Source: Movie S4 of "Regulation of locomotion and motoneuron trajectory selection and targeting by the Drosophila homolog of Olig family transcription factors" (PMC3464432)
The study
The authors make null alleles of the gene oli, which encodes a bHLH transcription factor whose function in flies was unknown. They examine where the protein is found in the embryonic, larval and adult nervous system, and compare mutants with wild type for survival, behaviour, glia and motoneuron axons.

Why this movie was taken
It is part of the basic description of the mutants' behaviour. It shows adult flies of the oliΔ9 mutant, in which a 1.53 kb deletion removes most of the gene; a separate movie shows a wild-type adult for comparison. Flies were filmed in a petri dish with a colour video camera on a dissecting microscope. There is no fluorescent marker; this is ordinary colour video. According to the caption, the file contains three video clips, so the view may jump from one clip to the next. Frame interval, playback speed and scale are not given, and many frames in the file are repeats.

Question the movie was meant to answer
How do adult flies without oli function move, in their legs and in their path over the surface?

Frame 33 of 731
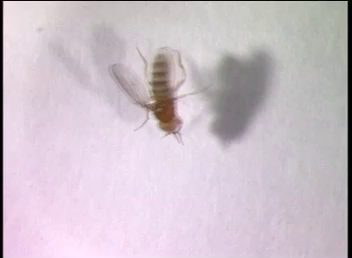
The system is an adult fly's walking apparatus: six jointed legs, the muscles that move them, and the motoneurons of the thoracic ganglia that drive those muscles. In normal flies, local interneuron circuits in these ganglia generate the stepping rhythm, sense organs in the legs report joint position and load, and descending neurons from the brain start, stop and steer the walk. Fast-walking wild-type *Drosophila* mostly use a tripod gait, in which the front and hind legs of one side swing with the middle leg of the other while the remaining three support the body; slow walkers mix in other leg combinations [PMC3545443]. This fly lacks most of *oli*, a bHLH transcription factor gene, and the card before the clip calls its behaviour "staggering", so the movie asks whether a nervous system built without *oli* can still coordinate the legs and hold a course.

The mutant has reached adulthood with a body, legs and wings that look grossly complete. Its forelegs reach close together ahead of the head, one middle leg stretches far out to the side while the other is bent closer in, and the hind legs trail beside the abdomen. One wing is held away from the body, while the other seems to lie along the abdomen; this may reflect poor postural control, but grooming or wing damage could look the same. A single frame cannot show whether the fly is stepping, so its gait and path remain open.

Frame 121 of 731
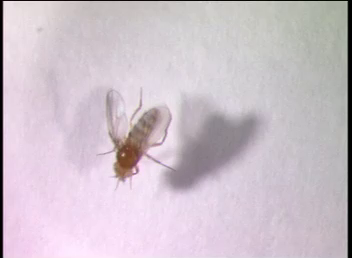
The mutant's motoneurons can drive stepping, so loss of *oli* has not paralysed the legs, but the walk gains little ground. Over this interval the fly covers less than one body length while its heading rotates about 35 degrees to its right, mostly in an early and a late bout. The left middle leg makes three quick swings, its foot planted between them while the body creeps past, and the left hind leg repeatedly bends forward and stretches back. The right hind leg does not match it: it stays stretched behind, and its foot slides forward by about half a body length without a visible swing, so it is probably dragged.

The trunk moves in jerks. Slow creeping is broken by abrupt sideways shifts of up to about a tenth of a body length, mostly to the right, with one strong shift to the left. Such jerks fit the staggering named on the card: support from the legs probably changes suddenly as they are loaded and unloaded. Turning normally requires different strokes on the two sides; poorly matched left and right output could produce this turn, though a voluntary turn would look similar. Unknown playback speed prevents a true speed estimate.

The left wing opens and returns over the abdomen several times, while the right stays out, so at least the left wing's position is changeable rather than fixed.

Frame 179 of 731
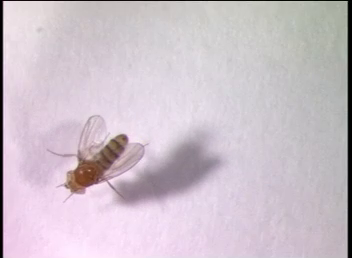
The thoracic circuits can complete swing and stance in this mutant: the left middle foot stays on one spot while the body moves past it, then swings forward and plants again. Stance muscles can therefore turn a planted leg into propulsion, and motoneurons can reverse the leg at the end of the stroke. Yet the fly advances only about half a body length, turning roughly 20 degrees further to its right. It gains most of this ground early, then nearly stalls, although the right middle leg still reaches forward.

The right hind leg, so far dragged, now makes one abrupt swing. After sliding along behind, it vanishes forward beneath the right wing as the trunk jerks to the left, and later its foot reappears beside the abdomen about half a body length further on. Its flexor muscles and their motoneurons can therefore act, and the drag is more likely a missing or rarely triggered step than paralysis. The mismatch between leg movement and progress probably reflects weak or poorly timed coordination among legs, but a voluntary pause or turn could look similar.

The left wing opens, folds back and opens again, ending with both wings spread and the abdomen exposed. Its hinge is mobile, so unstable control of the wing-positioning muscles is possible, though not shown.

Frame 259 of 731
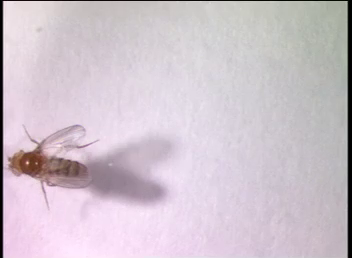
The mutant keeps creeping forward while veering to its right, covering less than a body length and rotating by roughly 50 to 60 degrees, mostly in the first two-thirds of the interval. Three successive intervals of rightward turning make a persistent left-right imbalance in propulsion more plausible, although one fly choosing to circle would look the same.

The legs contribute unequally. The left middle leg trails at first, swings forward and continues to reposition through the turn. The right middle foot holds while the body advances, disappears beneath the wing, then reappears planted farther round. The right hind leg, by contrast, stays extended behind, its foot drifting only slightly as the body turns. It probably acts as a pivot or drag on that side, as if its swing were delayed or weak, but sparse sampling could miss a quick step.

The left wing folds back along the abdomen while the right remains out, so the wing asymmetry persists during walking.

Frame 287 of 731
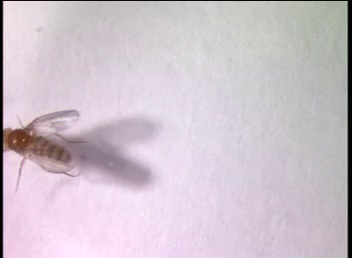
The left-side legs are stepping in an orderly way, so this mutant retains rhythm and some coupling between neighbouring legs. The left hind leg, first extended backward, is drawn forward under the wing; the left middle leg, planted until then, next swings forward and plants again while the hind leg extends rearward. This resembles the hind-to-front sequence of normal insect stepping, although one cycle sampled this sparsely is weak evidence.

The right side works less effectively. The middle foot takes one short forward step and holds, while the hind leg stays stretched behind, its foot creeping slightly forward without a clear swing. This strengthens the drag interpretation: left strokes probably push the body around an anchored right hind leg. The fly advances only about a third of a body length, partly sideways to its right, with a net rightward turn of roughly 20 degrees. Its heading wobbles partway back before continuing, suggesting unsteady left-right balance. The head is leaving view, so foreleg coordination cannot be judged.

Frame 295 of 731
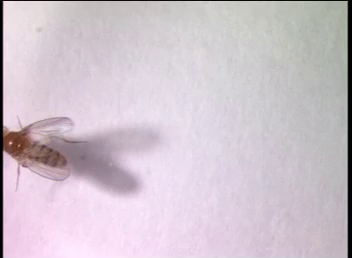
The left hind leg begins another swing: it was stretched behind the abdomen, then pulls quickly forward out of sight under the wing while the left middle foot stays planted. This matches the start of the earlier hind-then-middle sequence and adds modest support for preserved rhythm and coupling on that side, although whether the middle leg follows is not yet seen.

At the same moment the trunk lurches slightly forward and toward its left, by about a tenth of a body length at most, then nearly stops. Both middle feet and the right hind foot hold their places, so the body shifts over planted legs and the right hind leg still does not swing. The rightward turn pauses, perhaps because the left hind leg is momentarily unloaded and cannot push. The sideways lurch may reflect poor balance, though ordinary weight transfer would look similar.

The left wing also opens farther from the abdomen.

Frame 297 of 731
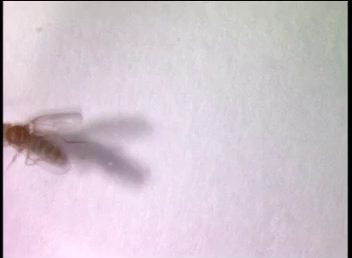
The mutant makes another of the abrupt whole-body jerks that keep interrupting its creeping. The thorax swings to the fly's right by about a tenth of a body length while the abdomen tip and right hind foot hardly move, so the rightward turn resumes around the rear. The size matches the sharpest earlier jerks, so this is a repeated feature of the walk, not a single accident. The trunk and wings blur and the right wing turns partly edge-on, consistent with the body rolling or lifting, though its direction is unclear.

The left middle foot leaves its planted spot for a position farther forward and closer to the body, while the left hind leg is now visible, sharply bent beside the front of the abdomen. This supports the hind-then-middle order, but the whole body moves too, so it may be a corrective step rather than a walking step. The right middle foot is no longer visible.

Sudden loss of support or poorly balanced leg extension could explain the jerk, and its recurrence makes a one-off startle response or attempted jump less likely. No fall or take-off is shown yet.

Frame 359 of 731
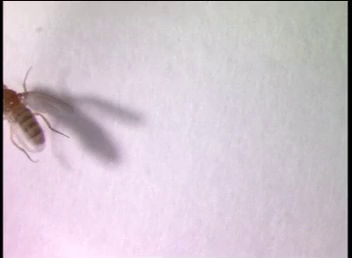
The mutant recovers from the lurch upright and keeps walking, so its legs and postural reflexes can restore support; no fall or take-off followed. After a slow phase it turns about 25 degrees further to its right, while advancing and shifting rightward by less than half a body length.

The right middle leg reappears splayed sideways, its foot held while the body creeps forward. It then steps outward and rearward, holds, and finally moves forward. The left hind leg is again drawn into a sharp bend, then extended behind the abdomen, so both sides still produce stepping movements.

The right hind leg shows no clear swing. Its foot slides forward by roughly a quarter of a body length in small increments, so the earlier "anchored" description was too strong: it is more likely dragged or lightly loaded. Weak flexor drive or a damaged leg could explain this, and quick small steps could be missed. The right wing remains held out at nearly the same angle to the body.

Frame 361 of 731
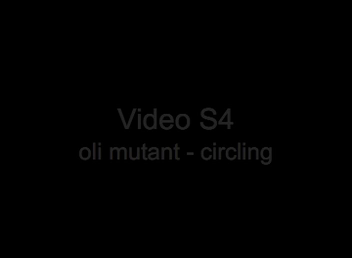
No fly is visible in this interval: the first clip ends with the mutant still turned to its right, and a title card reading "oli mutant - circling" introduces what is presumably the next clip. Nothing new is shown about the legs, and any change in posture or position after this break cannot be read as continuous behaviour, since the next animal may be a different fly.

The title shows that the authors treat circling as a behaviour distinct from the "staggering" of the first clip. It therefore does not settle whether the first fly's persistent rightward turn was a steering fault, a result of its dragged right hind leg, or a choice of direction. Sustained circling would need a lasting left-right difference in stride length, stepping rate or push, arising in the thoracic leg circuits, in descending steering signals from the brain, or from one weak or damaged leg. A fly circling with all its legs swinging would favour a steering fault over a dragged leg.

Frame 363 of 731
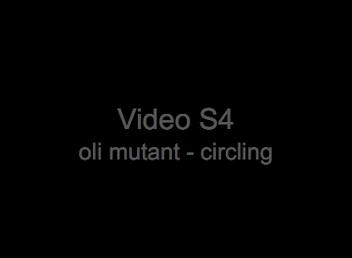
No fly is in view: the title card announcing circling in the *oli* mutant is simply fading in, so this interval adds nothing about stepping, posture or path. The evidence for the mutant's motor control therefore stands where the first clip left it, with working leg muscles and stepping on both sides, a right hind leg that seemed to be dragged, and a repeated turn to the fly's right. Whether that turning reflects a steering bias in the nervous system or one poorly working leg is still undecided. When a fly next appears, the useful test is whether its heading turns through full circles in one direction, and whether the legs on the inner side swing fully but with shorter strokes, or fail to swing.

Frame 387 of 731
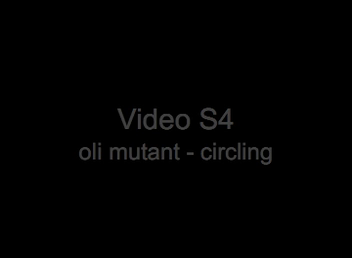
No fly appears in this interval; the card naming circling in the *oli* mutant reaches full strength and fades out again, so nothing new is learned about the legs, posture or path. The label is the authors' description of the behaviour, not an observation of it, and the cause of the turning in the first clip stays open.

One point is worth holding ready for the next fly. If loss of *oli* disturbs the motor circuits on both sides alike, different mutants could circle in either direction, each following whichever side happens to be weaker. A turn in the opposite direction would therefore not contradict the first clip, but would argue against a fixed rightward bias caused by the mutation itself.

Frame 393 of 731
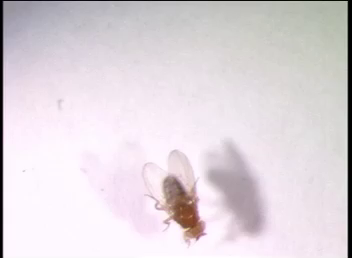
The second clip opens on an *oli* mutant with its body clear in view, but one posture cannot show whether it is standing, stepping or circling. It may not be the animal from the first clip, so the dragged right hind leg should not be assumed here.

The legs are held unequally. On the fly's right, at least two legs reach out from the thorax with bent joints, while on the left a leg lies close along the body, pointing back beside the wing. If this asymmetry persists through stepping, the two sides would push differently and could steer the body in a curve; a single phase of a normal stride, or a slight roll of the trunk, would look similar.

Both wings are spread in a V with the abdomen exposed between them. The more even spread differs from the one-sided wing posture that dominated the first clip, and makes altered resting tone in the wing-positioning muscles of both sides a possibility, though a transient posture is not excluded.

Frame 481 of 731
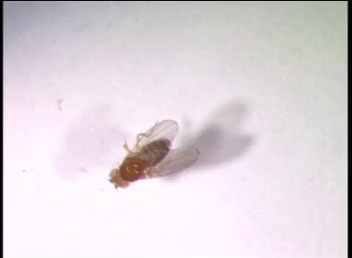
The mutant circles to its left, turning through roughly three-quarters of a circle along a path of about four and a half body lengths. The loop is about two body lengths across, and the heading turns left throughout, so this is sustained circling rather than a pause or pivot.

The body does not follow its own heading. It shifts sideways to its left more than twice as far as it moves forward, so the fly slips, or crabs, into the turn. Near the end the sideways motion comes in abrupt lurches that blur the thorax, carrying the body about one body length to the left in a short stretch. Normal flies steer with longer outer strokes, shorter inner strokes and forelegs that pull the body into the turn [PMC12778575]; here the outer legs probably push, or the inner legs pull, far more sideways than in an ordinary turn. Failure of the left legs to hold the body's weight would look similar.

The outer, right legs reach widely and change position: one hind leg stretches backward beside the wing and is later bent forward. The left legs often stay closer to the body but also reach out at times, so both sides still step. The leftward direction argues against a fixed rightward bias caused by *oli* loss, and no persistently trailing leg is evident, favouring biased steering or stepping over simple drag. Both wings remain partly spread.

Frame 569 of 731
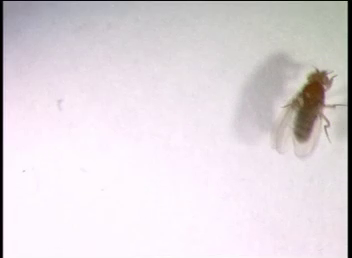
The mutant keeps circling to its left, turning through a further 210 degrees or so along a path of about four and a half body lengths. Together with the previous interval, this makes more than one full revolution without a sustained reversal, so the leftward bias outlasts many steps. The sideways slip persists too: the body shifts to its left about as far as it moves forward, less extreme than before. The bias is not constant. The fly nearly pauses at first, then speeds up, with one blurred lurch of about a third of a body length, and its sharpest turns are separated by a straighter stretch, so the curve is looser and the circle drifts across the dish. Fluctuating steering drive, or a stroke difference that varies with stepping, could explain this; a response to something outside the view is also possible.

The inner, left side is clearly capable: a left leg reaches well out from the body during much of the turn, is hidden later, then reappears less extended. The right legs also reposition, so drag by one immobile leg becomes less likely, though individual strokes remain unresolved. The wings partly close and reopen, showing that their posture can change during walking.

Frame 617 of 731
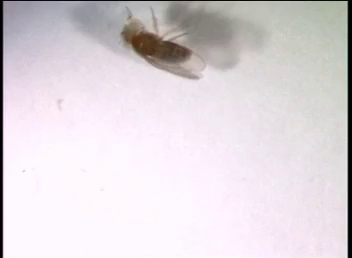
The mutant keeps circling to its left, turning roughly 80 degrees while covering about two and a half body lengths. The turn is spread over most of the interval rather than made in one pivot, so the left-right bias still acts during continuous walking. The outer, right legs change from trailing to reaching widely, and a left leg appears extended at times. This again favours biased steering or stepping over one immobile leg, although the head and forelegs are out of view for part of the turn.

Two lurches interrupt the walk. Early on, the body jumps by about a third of a body length forward and to its left, and at that moment the right wing vanishes from its spread position before returning; a quick wing movement during the lurch is likely, perhaps to regain balance. At the end, the heading swings a little further left and then back to the right by about 30 degrees, while the body slides nearly half a body length toward its left. The trunk also appears rolled, exposing the right legs while the left side is hidden. Poor lateral balance or a slip could explain this, but so could a sidestep or a tilted surface at the dish edge. Both wings finish closer together.

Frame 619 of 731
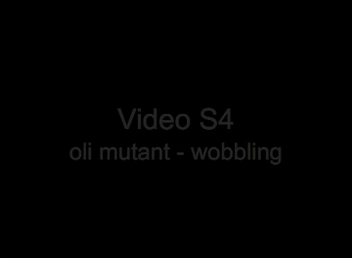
No fly is in view: the circling clip has ended and a card reading "oli mutant - wobbling" is fading in, so nothing new is shown about legs, posture or path. The next animal may be a different fly. The cut also leaves unresolved whether the circling fly's final sideways shift and apparent roll were a slip, a sidestep or a tilted surface.

The label shows that the authors treat wobbling as a separate feature from circling, and the two point to different faults. Circling needs a lasting left-right bias, whereas wobbling would mean that the body's support varies from moment to moment. In insects generally, steady support depends on timing between legs, adequate muscle force, and feedback from load and joint sensors. Body sway locked to each step would suggest poor timing or weak stance; irregular lurches followed by corrective steps would suggest poor balance control.

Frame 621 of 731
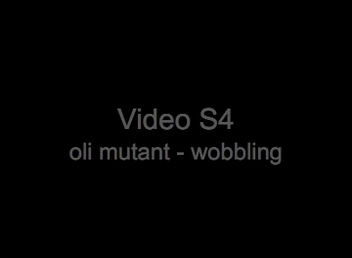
No fly is in view while the card announcing wobbling in the *oli* mutant fades in, so this interval adds no evidence about legs, balance or path. The case for poor balance so far rests on repeated jerks: the many sideways trunk shifts in the first clip, including the lurch from which the fly recovered upright, and the blurred leftward lurches of the circling fly. These recur, but irregularly, and none ends in a visible fall.

When a fly reappears, its feet will be as informative as its trunk. If the trunk sways over feet that stay planted, the leg muscles are probably holding the joints too weakly or unevenly; if feet slip or land in scattered places, faulty swing control or foot placement is more likely. Either could arise from altered motoneurons, their premotor circuits or sensory feedback, and behaviour alone cannot say which of these needs *oli*.

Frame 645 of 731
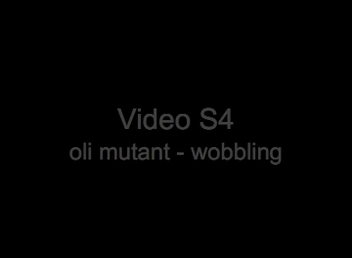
No fly appears in this interval; the card naming wobbling in the *oli* mutant reaches full strength and fades again, so the state of the legs, balance and path is unchanged from the earlier notes. "Wobbling" remains the authors' description until a fly is seen to do it.

One further distinction will matter in the next clip. Circling and wobbling need not come from separate defects: if the left and right leg circuits are poorly matched, a steady mismatch would bend the path, while a mismatch that varies from step to step would rock the body or swing the heading from side to side. A fly that wobbles while holding a roughly straight course would favour variable output without a lasting bias, whereas one that wobbles and also curves would suggest that the two faults can occur together.

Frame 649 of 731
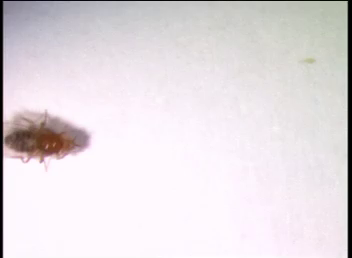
The third clip opens on an *oli* mutant near the edge of view, with its abdomen trailing and its front end facing into the field. One posture cannot show whether it wobbles. This may be another animal, so the earlier leg faults and turning biases should not be carried over.

The legs on the two sides are held more evenly than at the start of the circling clip. The middle legs reach sideways from the thorax in a similar way, and hind legs point back beside the abdomen. If the fly is upright, this wide stance would help resist rolling, and there is no obvious standing left-right bias. Matched limbs in one frame can still be poorly timed during walking. Whether the body is level or rolled is unclear because its shadow merges with the outline, and the wings are too indistinct to judge their posture.

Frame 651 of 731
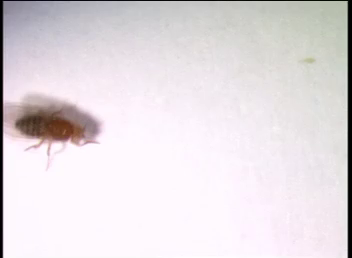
The mutant's trunk sways sideways over its legs: within this very short interval the body moves forward and toward its left by somewhat under a fifth of a body length each way, while the heading swings slightly to its right. The right middle leg probably stays planted, since its tip holds almost the same spot as the thorax moves away and the leg becomes fully exposed. The right hind foot shifts forward and the right foreleg now reaches ahead, so stepping accompanies the sway.

The left middle leg, splayed sideways before, now appears short or hidden beside the thorax. With the right legs more exposed, this suggests a roll or sag toward the left, as if the left legs gave weak support or the right leg pushed unopposed. A swinging left leg during an ordinary step could look similar. This is the first sway in this clip; repeated swings would be needed to call it wobbling. The even stance noted earlier was only momentary. The wings are now visible behind the abdomen, partly spread.

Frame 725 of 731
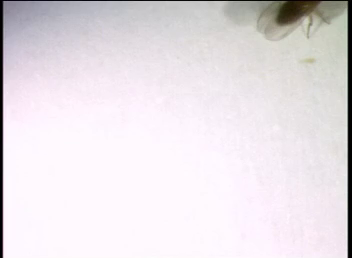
The mutant wobbles as it walks: its body sways from side to side over about four body lengths, and through the first half of the walk the sway reverses at almost every sampled frame, each swing being up to about a fifth of a body length. The legs alternate with it. When the body shifts to its left the right legs are stretched out; when it moves back, the left middle leg reaches out and the right legs sit closer. The sway is therefore probably locked to stepping, as if each set of stance legs pushes too far sideways or holds the body too weakly before the next set takes over. The alternation also suggests that the left and right legs still take turns, although sampling is close to the sway's own pace.

A slower waver is added to this: the heading swings left, partly back to the right, then left again, with net leftward turning of roughly 30 degrees. During the rightward swing, the body shifts nearly half a body length toward its left, repeating the combination seen at this clip's start. Left-right push therefore probably varies from stride to stride, on top of a possible leftward bias, although a normal fly choosing a new course could also curve. The left middle leg extends repeatedly, which weakens the idea of a persistently weak left side. The fly slows briefly twice, then starts to leave view, without falling.

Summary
Walking in flies depends on thoracic circuits that time the six legs, motoneurons that drive their muscles, leg sensors that report load and position, and brain signals that steer. Adults lacking most of *oli* still step, so these parts work at least in outline.

In the "staggering" clip (frames 33–359), the mutant creeps forward, turns to its right, and its trunk jerks sideways again and again. Its left hind and middle legs step repeatedly, while the right hind leg slides along behind with only one visible swing (frames 159–179).

In the "circling" clip (frames 393–617), a mutant turns left through more than one full circle, moving about as far sideways to its left as forward, with some abrupt lurches. In the "wobbling" clip (frames 649–725), the body sways left and right, in step with alternating leg extension, while the heading wavers. No fly is seen to fall.

Uneven left-right output that is lasting in some bouts and variable in others would fit all three clips, but that is an inference.

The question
The movie answers this partly. Flies without *oli* function can step and stay upright, but their bodies jerk or sway and their paths bend: jerky rightward turning (33–359), leftward circling with sideways slip (393–617) and step-linked swaying (649–725). Leg use is often unequal, most clearly in the first clip. In the companion wild-type movie, straight runs are smooth and follow the heading, wings mostly folded; some sideways movement occurs there only while turning.

The path is shown well; full leg coordination is not. The frames cannot establish or exclude a tripod gait, and unknown playback speed prevents a speed estimate. With three selected clips, the movie cannot show how common these faults are or which cells cause them.

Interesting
First, turning direction differs between clips, and the circling fly slips sideways into its turn, more than twice as far as it advances in the first loop (393–481). Loss of *oli* may weaken left-right matching without fixing the side. Confidence is high for the motion, low for the cause, since these may be only two animals. Repeated tracking of many mutants and controls would show whether each fly keeps its own bias.

Second, the right hind leg slides without stepping for most of the first clip, yet swings once. It is therefore not paralysed; its step may be weakly driven or rarely triggered, or the leg may be injured. Confidence is moderate that it is dragged, low on why. High-speed filming from below, followed by imaging that leg's motor axons and muscles, would separate these.

Third, the wings are often spread during walking, one-sidedly in the first clip, yet can move, unlike the mostly folded wings of the wild-type fly. Control of wing-positioning muscles may also be altered. Confidence is low, because damage, arousal or balancing could look similar. Scoring wing angle in mutants, wild type and *oli*-rescued flies, and recording from those muscles, would test it.

